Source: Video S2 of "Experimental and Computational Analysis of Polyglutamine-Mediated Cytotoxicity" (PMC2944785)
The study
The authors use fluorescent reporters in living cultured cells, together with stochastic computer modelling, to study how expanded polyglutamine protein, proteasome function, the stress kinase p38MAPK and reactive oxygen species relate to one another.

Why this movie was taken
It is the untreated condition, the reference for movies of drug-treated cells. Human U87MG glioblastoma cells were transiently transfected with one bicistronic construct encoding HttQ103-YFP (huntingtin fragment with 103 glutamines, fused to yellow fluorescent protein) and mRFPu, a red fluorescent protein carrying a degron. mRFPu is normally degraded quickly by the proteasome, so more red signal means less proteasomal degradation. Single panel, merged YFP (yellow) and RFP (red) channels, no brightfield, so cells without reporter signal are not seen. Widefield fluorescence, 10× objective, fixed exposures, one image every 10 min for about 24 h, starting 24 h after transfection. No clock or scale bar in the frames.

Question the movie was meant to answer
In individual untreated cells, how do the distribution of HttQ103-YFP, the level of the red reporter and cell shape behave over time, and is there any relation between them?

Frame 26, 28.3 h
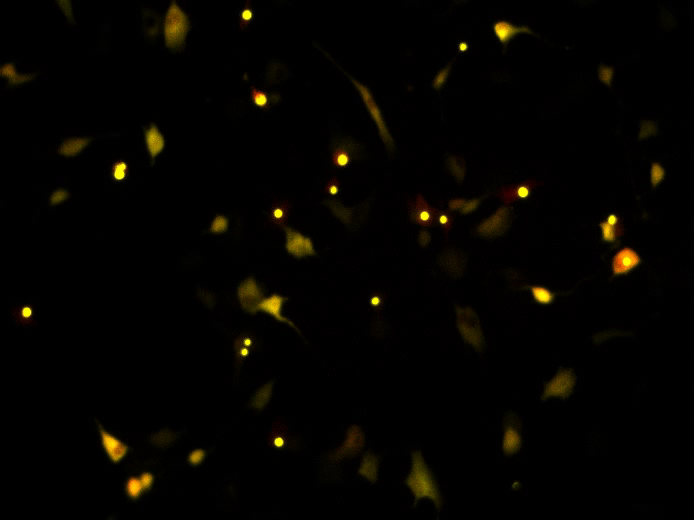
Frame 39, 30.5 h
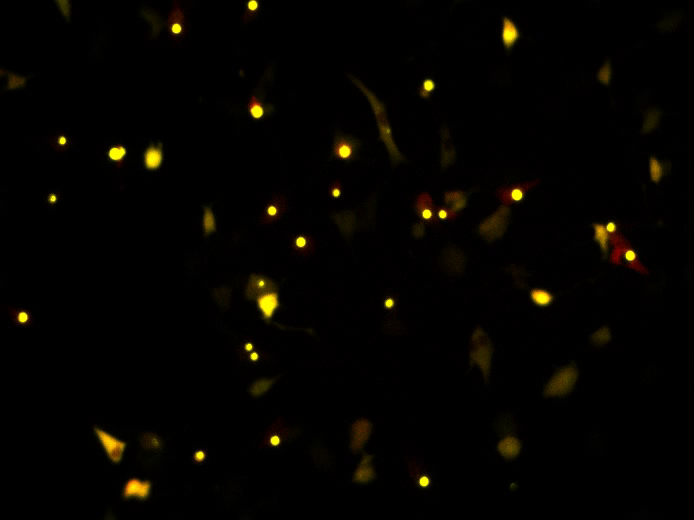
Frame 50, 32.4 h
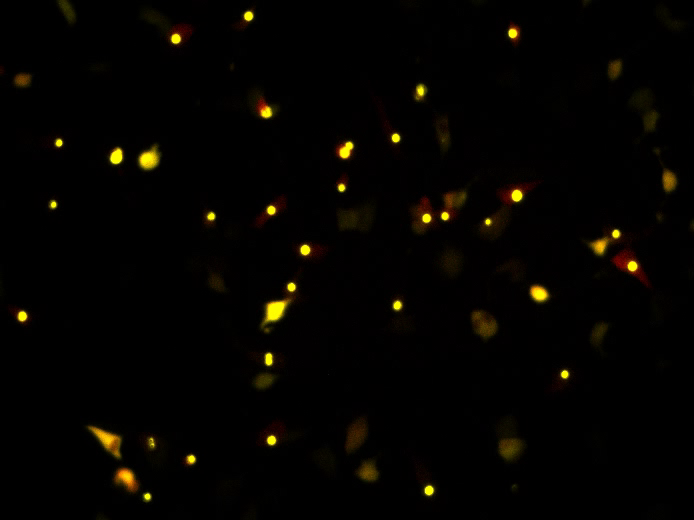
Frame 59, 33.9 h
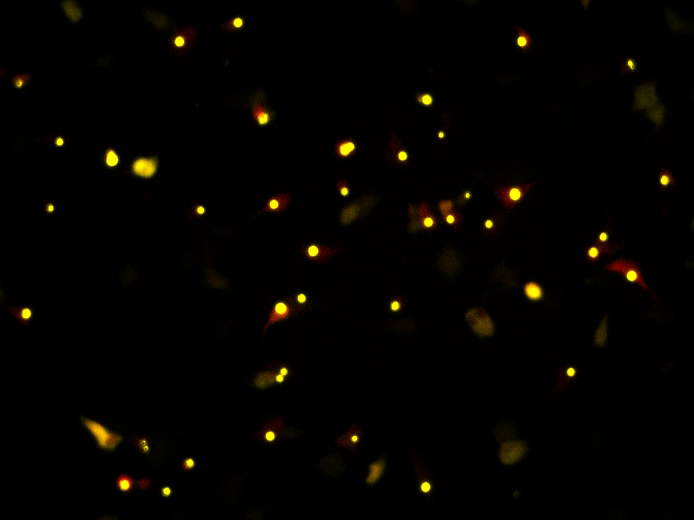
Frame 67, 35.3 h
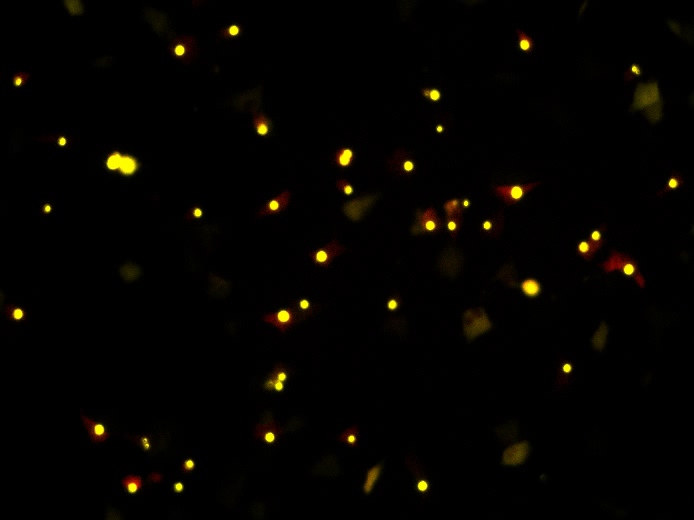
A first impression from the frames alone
MRFPu climbs for many hours after the soluble huntingtin has gone, but only in some inclusion-bearing cells. Seen: mRFPu does not jump when YFP drains, yet it later rises about 2.5-fold in one cell and about fourfold in another. The reddest cell and most dim cells show no such rise, and neither does a cell that stays diffuse. Unmasking cannot explain a rise hours after drainage. Established: a degron reporter should settle quickly to a level set by synthesis over degradation. Inference: either aggregation is followed by a slow decline in proteasome capacity, or transcription from the plasmid keeps rising. The split between risers and non-risers may be the key observation, because all cells carry the same bicistronic construct.

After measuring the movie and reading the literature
Red reporter climbs where inclusions keep growing
After huntingtin collapses into an inclusion, 11 of 27 measured untreated cells went on gaining the red proteasome reporter, more often when the inclusion itself kept growing, so continued protein production may contribute and red alone does not show that the proteasome is slowly failing; the cause was not tested.

What causes the rise cannot be decided from these films: the needed tests, a stable red protein and a late block of synthesis, were not done. What can be seen is as follows.

The two cells the first reader picked out are real. The former spindle and the central inclusion cell lose their diffuse huntingtin, then redden for the rest of the film, about 2.5-fold and nearly fourfold in integrated signal. Their red area grows too, so they are not merely contracting. Just outside the inclusion there is much red and little green, while a larger saturated yellow mass has almost no red halo, so this is not leakage of yellow light. The reddest cell stays level (x0.84).

Three parts of the description need changing. The rise is not a late phase in the spindle cell, which gains red at a similar rate before and after drainage. There are not two kinds of cell: of 27 audited inclusion cells, 11 rise, 15 stay flat and one falls, along a continuum. And diffuse cells are not exempt: 8 of 16 tracks gained red by more than half, though several are dim and none was matched for expression; the longest stayed flat.

Red gain goes with growth of the inclusion (rho 0.57, n=27). Across four movies red rose in 24 of 39 growing inclusions and 4 of 21 static ones. Against this, 15 growing inclusions showed no rise, the main movie alone gives p 0.09, the first looser tests were null, the drug movies are not individually significant by integrated red, and tracks were excluded after looking. Growth needs huntingtin, made from the same transcript as the reporter. I therefore infer, at about 55%, that differing continued synthesis is a major cause of the split. In brightfield, the three risers I inspected are spread and attached and one weak cell is phase-bright; viability was not scored further.

The proteasome is not excused. The central cell goes on reddening after its inclusion stops enlarging, and several diffuse cells become redder relative to yellow. A reporter with a half-life near 30 minutes, the paper's model value, should not accumulate linearly for 20 hours if degraded normally. Impaired degradation could also enlarge inclusions.

The source paper shows a plateau for its one untreated cell and a flattening mean, while its PI and BSO example cells keep rising. What remains new is the minority of untreated cells that do not reach a plateau, and the association with inclusion growth: a new case of a known kind.

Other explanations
1) Progressive post-aggregation loss of proteasome capacity (about 25% as main cause of the split). For: linear accumulation in IB 9 and 25, red rising after IB growth stalls in IB 25, post-IB rises also under PI. Against: IB 9 was already rising before drainage, some diffuse cells rise, and red generally tracks IB growth. Not separable from synthesis here; impaired degradation could raise both red and IB size.
2) Impairment that began before the inclusion and simply persists (compatible with the best explanation). For: pre-IB rise in the source paper (Fig 2B), IB 9 slope through drainage. Against: IB 15 and 21 are red early, then flat or falling.
3) Death or loss of synthesis in non-risers (about 10% as sole cause; may contribute). For: IB 6, weak and dim, is phase-bright. Against: IB 15 stays elongated without rising. Viability was inspected by eye in only a few cells.
4) Contraction or rounding: explains IB 22, 18, 40 in part; rejected for IB 9 and 25, where red area grew.
5) YFP bleed-through or glare: rejected for IB 9 and 25 by halo controls, not tested one by one in the others. Global gain or focus drift: unlikely, flat and falling cells share the same frames.

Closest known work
Nearest opened: PMC2944785 (source). Same construct, cells and reporter; already shows pre-IB rise in untreated and post-IB rise in PI and BSO example cells. Left as new: 11 of 27 audited untreated IB cells rising instead of reaching a plateau, and the correlation with IB growth.
PMC4179678 (review, opened passages): aggregate formation correlates with UPS recovery (citing Mitra 2009); CL1-degron reporters accumulate in polyQ-expressing cells (Bence 2001, Bennett 2005); CL1 is itself aggregation-prone.
PMC2640959 (Mitra 2009): tried, not in the open collection, so the most relevant single-cell study was not read.
PMC8368079 (opened passages): yeast mHtt inclusions grow from newly synthesised protein and the UPS keeps spare capacity; no bicistronic degron reporter.
PMC2662425 (opened passages): GFPu does not accumulate with inclusions in R6/2 brain; reporter mRNA was checked because level depends on synthesis.

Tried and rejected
YFP bleed-through and glare (halo profiles). Contraction (integrated red and red area). Absolute red gain vs initial red or early IB size: no correlation; log fold vs initial red rho -0.26, p 0.16, vs final IB size rho 0.19, p 0.31. First IB-growth tests null, so the later correlation depends on per-time isolation, log folds and dropping five tracks after seeing the data. Main-movie Fisher p 0.09. Within-movie correlations null in S4, S6 and S8, though S4 P95 vs IB gave rho 0.45, p 0.03. S1 as replicate: same field. Literature searches found no paper describing this split.

